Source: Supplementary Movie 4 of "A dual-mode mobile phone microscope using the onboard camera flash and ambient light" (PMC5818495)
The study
The authors build a 3D-printed clip that holds a second phone camera lens in front of an iPhone 6s camera, making a microscope of 1x optical magnification lit by the phone's own flash (brightfield) or by ambient light (darkfield). They try it on several kinds of sample.

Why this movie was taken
It is part of the test on microscopic aquatic life. Pond water (Carlton Gardens, Melbourne) was put directly into a glass capillary slide, 3 mm wide and 0.3 mm deep, roughly as wide as the field of view. Single brightfield view, unstained, lit by the flash; low magnification (1x digital zoom). The species of zooplankton is not given. The slide could be moved by hand during filming, so the whole scene may shift. Zooplankton in these samples measured 0.05–0.3 mm. No scale bar, clock or frame interval is given.

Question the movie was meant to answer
What can be seen of the zooplankton and its behaviour at low magnification with this microscope?

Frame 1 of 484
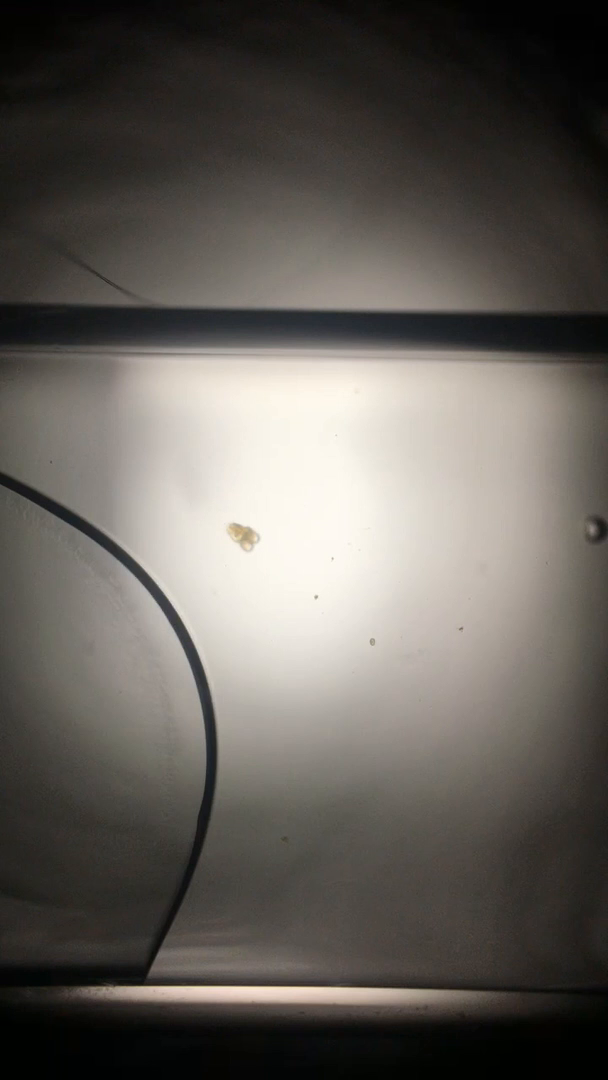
The system is a small pond community confined in a flat water channel: zooplankton, probably with algae, protists and detritus that many of them feed on. Animals of this size swim where viscosity dominates, so they must keep working to move. In other studies, rotifers glide by beating a crown of cilia, which also draws in food, while small crustaceans row in jerks with muscle-driven limbs. The movie tests whether such swimming styles, and any body form, can be recognised at low magnification. The 0.3 mm depth keeps the animals in a thin sheet but leaves them room to swim and turn.

The most conspicuous candidate organism is a translucent, lightly pigmented body of several rounded lobes, lying in open water near an air bubble whose curved meniscus bounds the available water. Judged against the 3 mm channel, it is roughly 0.15 mm long, within the zooplankton range. Its lobes could be a rotifer carrying eggs, but a cell cluster or detritus would look similar; no cilia, limbs or gut are resolved. The scattered specks, a few tens of micrometres or less, could be protists, algae or debris. One frame cannot show which are alive; independent movement, distinct from a shift of the whole slide, would.

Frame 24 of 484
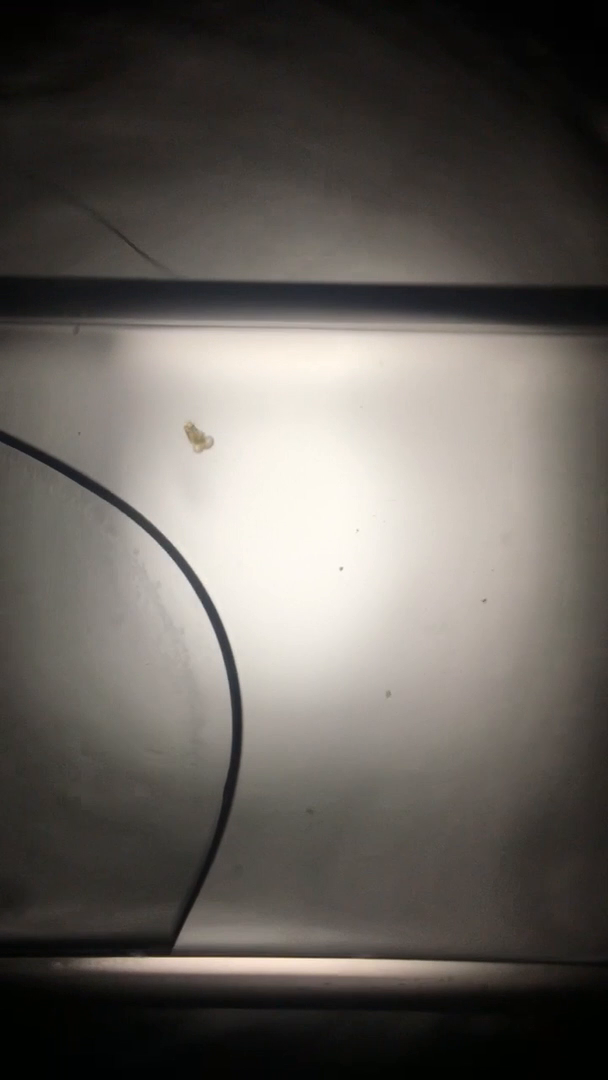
The lobed body is alive and swimming. After subtracting the slide's shift, which the meniscus and most specks share, the animal travels obliquely toward the nearer side wall, covering roughly 0.5 mm, about three body lengths. It moves smoothly, without visible jerks, while its pace about doubles, from some 13 to 25 µm per frame. That favours a continuous propeller such as a rotifer's ciliary crown over rowing limbs, though brief strokes could be missed. The pigmented end leads and the clear rounded lobes trail, strengthening the idea of a rotifer carrying eggs at its rear; cilia remain unresolved. Its outline narrows and the lobes overlap as it goes, probably because it rolls or turns.

A second, smaller organism also moves: one speck, a few tens of micrometres long, leaves its neighbours and heads toward the opposite wall by nearly 0.4 mm, its pace roughly tripling. It could be a ciliate, flagellate or small rotifer. The two travel in opposite directions while nearby specks keep their spacing, so a common current cannot explain both. Both quicken over the same frames, however, so a shared stimulus or uneven frame timing cannot be excluded. Those specks are probably settled algae or debris.

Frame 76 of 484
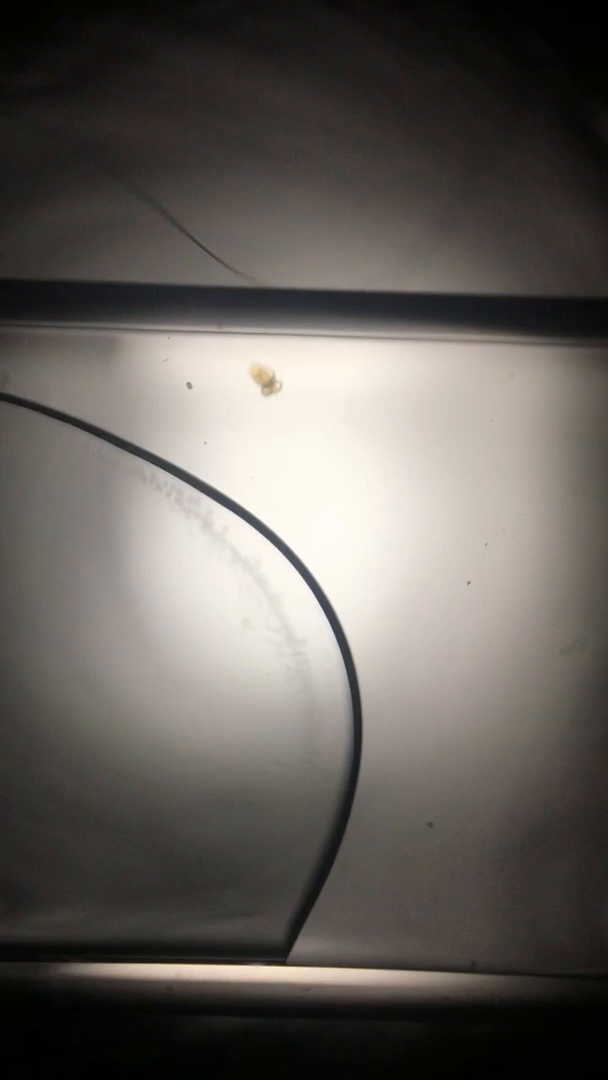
The lobed animal reaches the wall, stops abruptly and turns full circle there, a change of behaviour that passive drift cannot explain. Relative to the slide it first swims another 0.4 mm at about 30 µm per frame, pigmented end first, until it almost touches the glass. Its forward pace then collapses within a frame or two. Over about 20 frames the pigmented end swings from the wall through open water and round to face obliquely wallward again, some 320° in one sense, while the body drifts no more than about 0.2 mm from the glass. The outline shortens midway, so it probably also tilts in depth. For the last 15 frames it holds still, facing the wall obliquely. Contact with the glass may have triggered this; rotifers are known to alternate free swimming with attachment to surfaces (PMC10121490), but no foot or cilia are visible here.

The small swimmer instead holds a nearly straight course for about 1.2 mm, reaching the opposite wall. Its pace is now steady rather than accelerating, which suits continuous ciliary or flagellar propulsion.

A third, oval body comes away from the nearer wall by about 0.25 mm, then begins to turn back, while other specks keep their spacing. It is probably another slow swimmer, because the reversal happens while the animal is still and can hardly be stirring a new current.

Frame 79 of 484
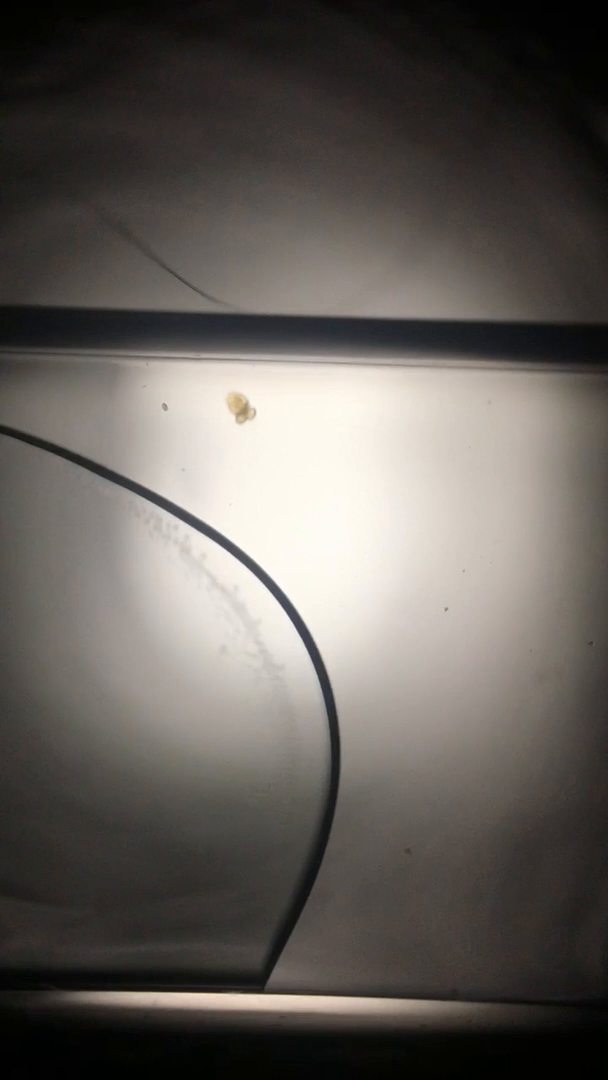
The lobed animal stays put, still lingering near the wall. The slide's shift, shared by the meniscus and specks, accounts for nearly all the apparent motion. Against those specks the animal moves only about 10–20 µm, around a tenth of its body length and close to the limit of measurement, with its pigmented end still nearest the glass and its clear lobes behind. A rotifer can hold position by changing its ciliary beat or attaching with a foot, but neither structure is resolved, so the cause of the pause is unknown.

The oval body that earlier left the wall, about 30 µm long and roughly 0.35 mm from the animal, shows the clearer motion: it creeps about 20 µm back toward the glass, while a smaller speck beside it stays with the slide. Having gone out and now returning past a speck that does not move, it is more likely a slow protist than a particle in a current. It neither approaches nor circles the animal, so these few frames give no evidence of feeding.

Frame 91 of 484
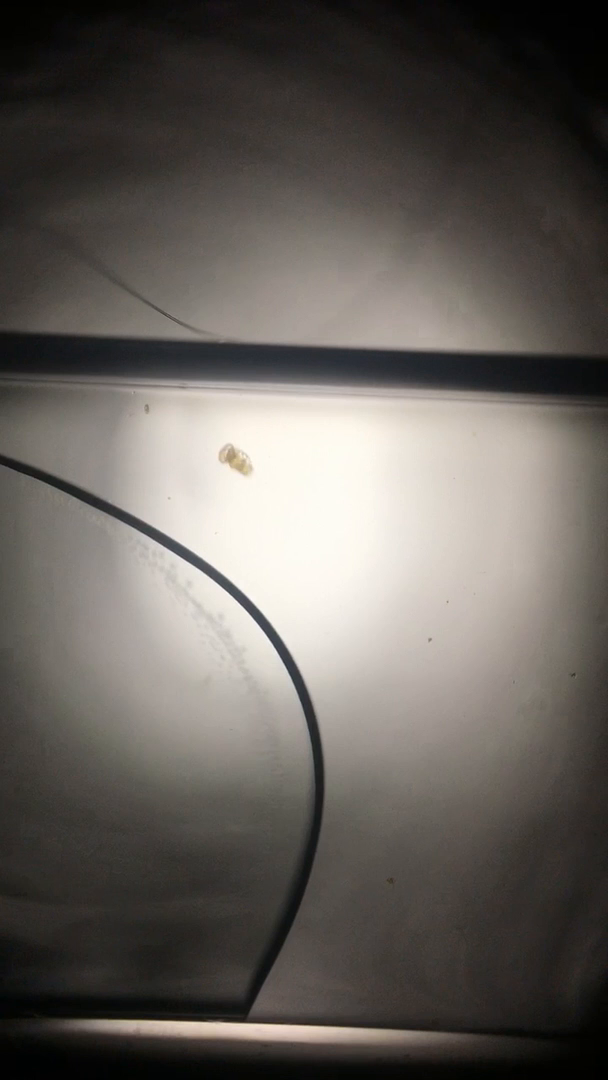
The lobed animal ends its pause with a U-turn and swims away from the glass. Its pigmented end swings smoothly through about 165°, from facing the wall to facing open water, in the same sense as its earlier full turn at this wall. It first pivots almost on the spot, and its outline shortens midway, probably as it tilts in depth. Only as the pigmented end comes round does it gain ground, covering about 0.13 mm relative to the settled specks. The same end leads again, so this is reorientation rather than reversed swimming. Rotifers are known to steer by uneven ciliary beating or bending, either of which could produce this turn, though neither can be resolved here.

The clear, thin-rimmed lobes swing round with the body and stay at its rear, so they are firmly attached, as carried eggs would be.

The oval body continues steadily toward the wall, by about 0.13 mm, while a smaller speck nearby barely moves. Its progress while the animal turns away favours a slow protist, although a local return current remains possible.

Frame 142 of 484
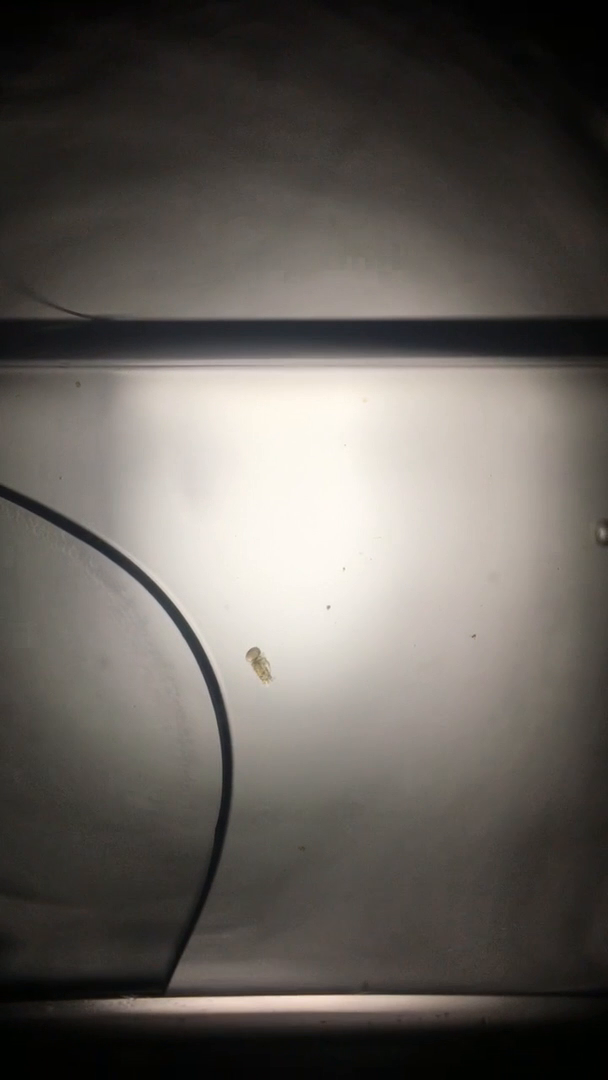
The lobed animal has resumed sustained cruising. It leaves the glass slowly, then roughly doubles its pace and holds it, covering about 1.3 mm net relative to the settled specks. The pigmented end leads throughout. Nearing the bubble, the animal veers before visible contact and skirts the curved meniscus at less than a body length. Active steering or hydrodynamic deflection by the air–water boundary could bend its path.

The trailing lobes repeatedly separate into two rounded bodies and then overlap, which fits a body rolling around its long axis as it swims. Many rotifers swim this way, so an egg-carrying rotifer remains the best reading. Small points at the front could be spines or part of the crown, but are barely resolved. Extended, the animal with its lobes measures about 0.2 mm, slightly more than first estimated.

The oval particle reaches the wall, then moves along it by roughly 0.2 mm before slowing. Because the animal is by then well away, a crawling protist becomes likelier than a particle carried by its current.

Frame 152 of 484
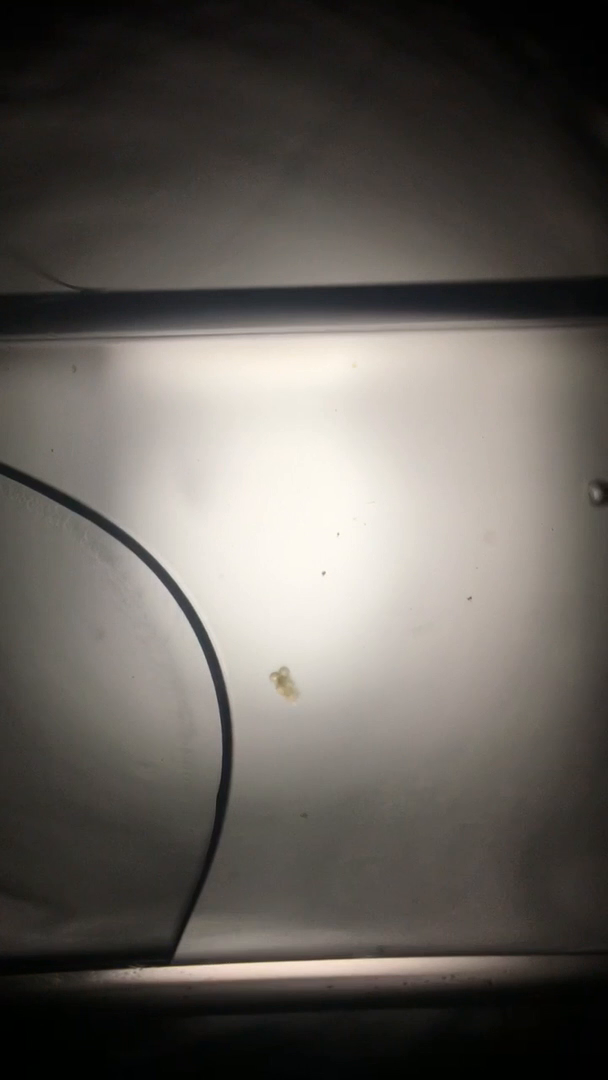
The lobed animal keeps cruising and pulls gradually away from the bubble instead of stopping there as it did at the glass. Relative to the settled specks it covers about 0.28 mm, more than one body length, at a nearly even pace. Its pigmented end leads and its body axis stays close to the direction of travel. The path bends gently away from the meniscus, widening the gap by about 0.1 mm. This steady progress again fits continuous ciliary propulsion, and alignment of body and path argues against passive sideways drift, but steering and deflection by the boundary still cannot be separated.

The trailing end changes from one rounded lobe to two clear ones side by side, while overall length hardly changes. A partial roll about the long axis would expose a hidden lobe this way, as expected of a rotifer carrying at least two eggs.

The oval body, having crept along the far-off wall, now leaves it again by about 0.06 mm. The lobed animal is some 1.3 mm away, so this is probably the oval's own slow movement; it is likely a small protist that works along and off the glass.

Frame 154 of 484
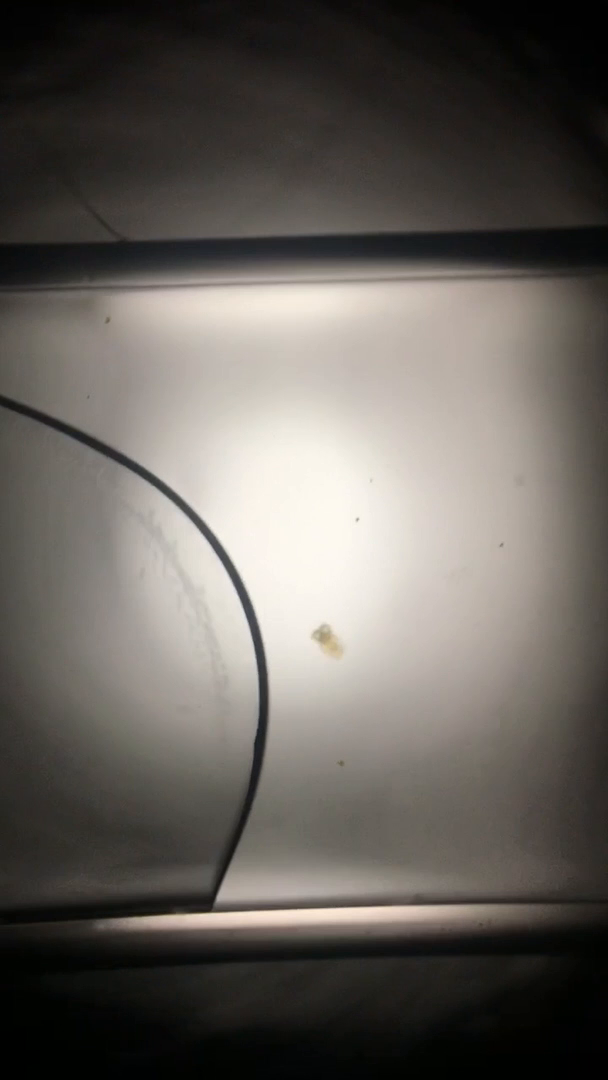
The lobed animal is still cruising, with its propulsion apparently uninterrupted. Most of its apparent motion comes from the slide, which shifts the settled specks and meniscus too, faster toward the end. Measured against those specks, the animal advances only about 0.05 mm, around a quarter of its length with lobes. It moves forward in both frame steps, at about the pace of the preceding stretch, and neither stops nor turns. The pigmented end leads and the path still diverges slightly from the meniscus, as expected if continuous ciliary beating drives it, although cilia are still unresolved.

The clear trailing lobes look more overlapped than before. This could be a further small roll of a rotifer carrying eggs, but blur as the slide moves could merge them too.

The oval body near the distant wall remains visible and shifts by no more than about 20 µm, so its excursion off the glass has paused.

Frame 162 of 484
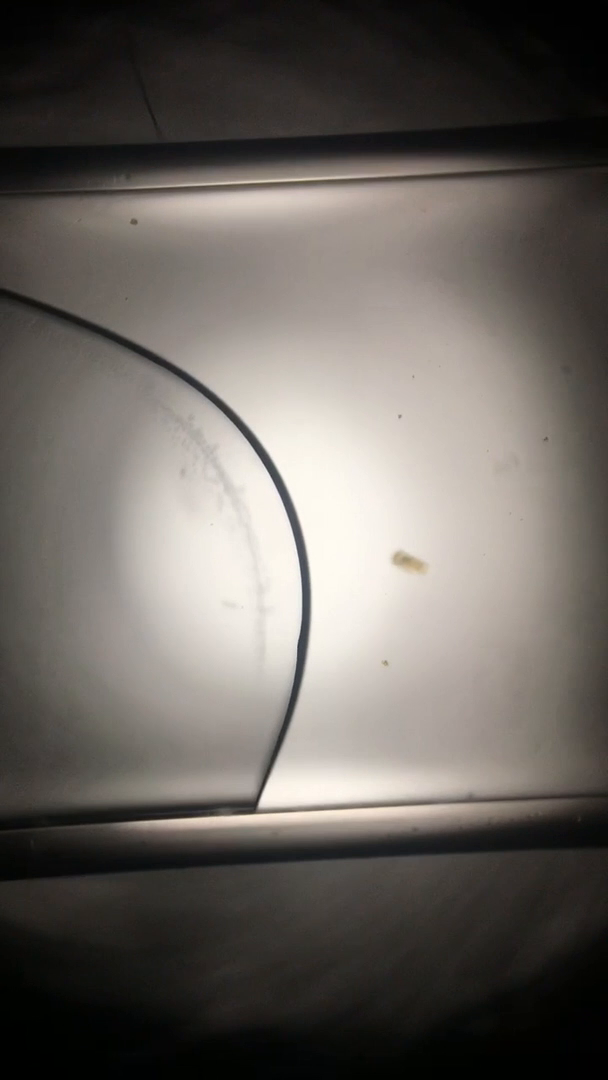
The lobed animal steers while cruising, bending its course further into open water without slowing. Relative to the settled specks it covers about 0.22 mm, roughly one body length, at much the same pace as before. Its body axis swings about 30° away from the meniscus and the nearer wall, mostly early on, and the path bends with it before straightening. The gap to the meniscus widens by nearly 0.2 mm. Because the turn continues as the boundary recedes, active steering now seems somewhat likelier than deflection. Uneven beating of a ciliary crown could produce such a gentle curve, though no cilia are resolved.

The two clear trailing lobes are distinct at first, then merge into a more compact rear end while the whole body looks narrower. A roll that brings a flattened body toward edge-on would explain both.

A small pigmented speck about 0.5 mm away, perhaps an alga, stays with the slide. The animal turns away from it, so pursuit of this particle is not supported.

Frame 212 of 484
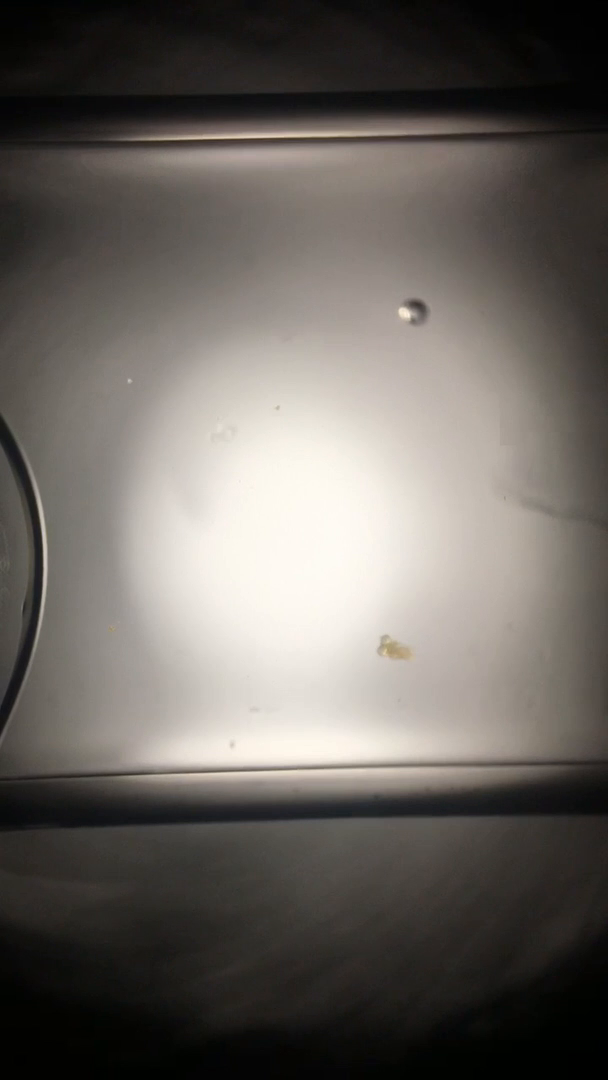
The lobed animal keeps cruising through open water, covering about 1.3 mm net, roughly seven body lengths, at a nearly even pace relative to the settled particles. Its pigmented end leads throughout, but its course weaves: it slants toward the side wall opposite the one where it lingered, runs almost parallel to it, then slants toward it again. The body axis swings with the path while the clear rear lobes separate side by side and overlap again about three times. Together these changes suggest rolling along a helical path, described as characteristic of rotifers (PMC10121490), so the earlier bend away from the meniscus may have been part of this weave rather than a separate steering response.

Several short, pointed projections become visible at the leading end. Front spines and rear eggs would suit a *Brachionus*-like rotifer, though this identification remains tentative and no cilia are resolved.

A pale lobed particle and a round, refractile body, probably a small air bubble, keep their spacing and show no sign of swimming. A small speck at the wall the animal is approaching does move: it creeps about 0.15 mm along the glass, then lifts off it by about 0.1 mm, so it is probably another small swimmer.

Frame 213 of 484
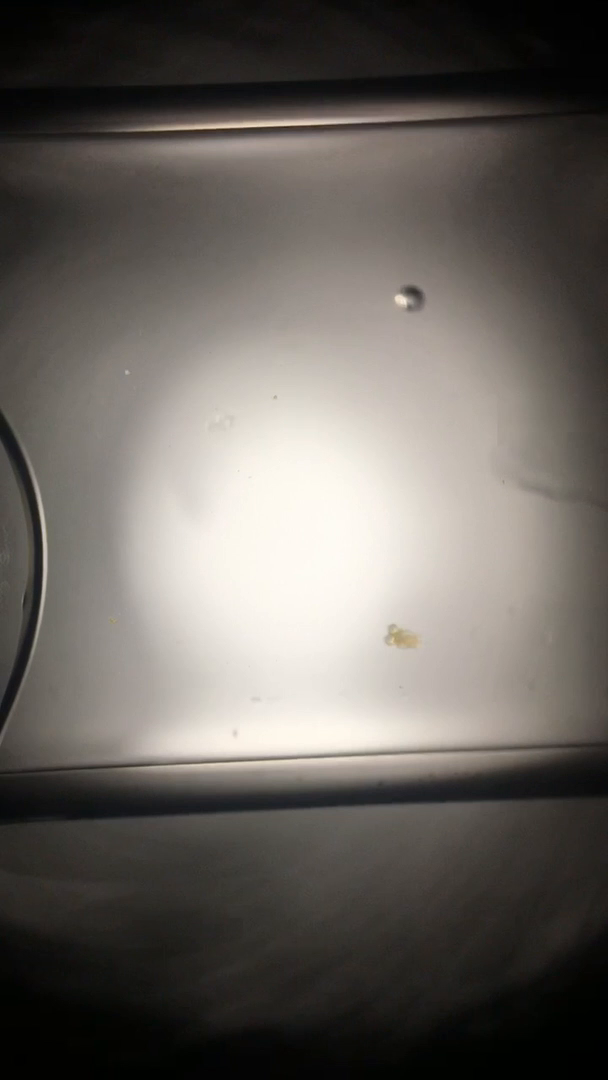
The lobed animal keeps cruising, with no stop, turn or jerk. Most of the visible displacement belongs to the slide, which shifts and rotates slightly, carrying the settled specks and the small bubble with it. Measured against a speck close by, the animal advances only about 30–40 µm, under a fifth of its length. This roughly matches its average pace per frame over the preceding stretch, so propulsion appears uninterrupted, as expected from continuous ciliary beating, although no cilia are resolved.

Its pigmented end still leads, slanting gently toward the nearer side wall, and its body axis stays within a few degrees of its earlier angle. The two clear lobes remain attached at the rear and look slightly more distinct. A small roll could expose them, but blur could do the same, so one frame step adds little to the helical-swimming interpretation or the tentative rotifer identification.

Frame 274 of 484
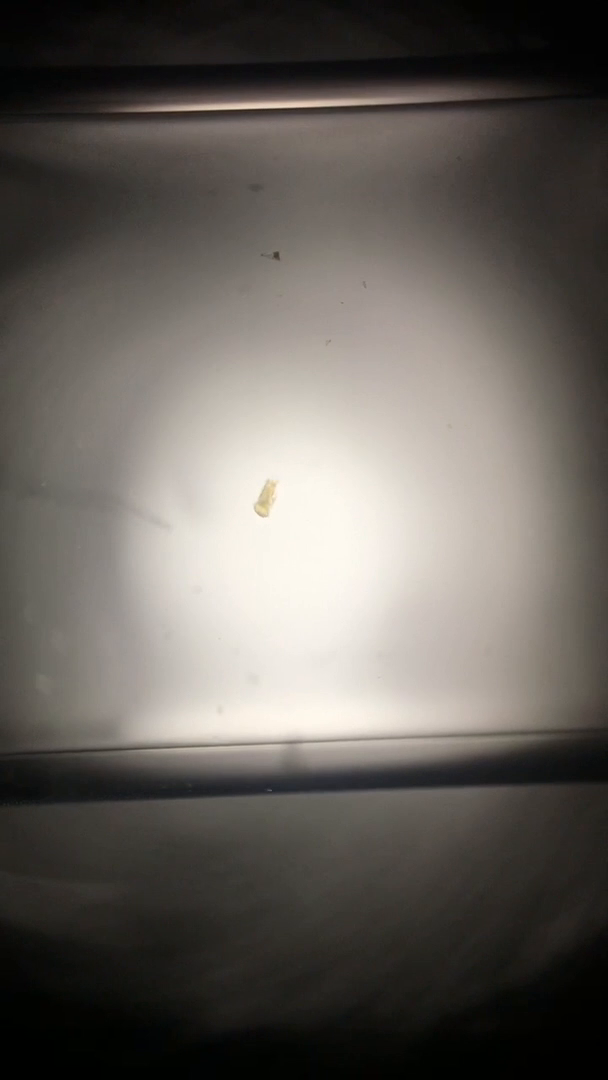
The lobed animal keeps cruising but changes its heading in open water, turning away from the nearer side wall instead of continuing toward it. Relative to the small bubble and settled specks, it covers about 1.6 mm net, roughly eight body lengths, at much the same average pace as before. It first runs almost parallel to the wall, then slants toward mid-channel, doubling its distance from the glass to about 1.2 mm. It never touches the wall and has left the large meniscus behind, so contact cannot have triggered this turn. The mean course bends gradually, by about 60°, which suits a sustained bias in ciliary thrust better than one sharp steering response.

The body axis swings back and forth with the path about every 27 frames, and the two clear rear lobes separate and merge twice per swing, about every 13–15 frames, before closing into one compact base. A flattened body showing its front and then its back once per turn would do exactly this, so the animal probably rolls continuously on a helical path with two carried eggs. Short points at the leading end reappear, supporting a *Brachionus*-like rotifer, although the ciliary crown remains unresolved.

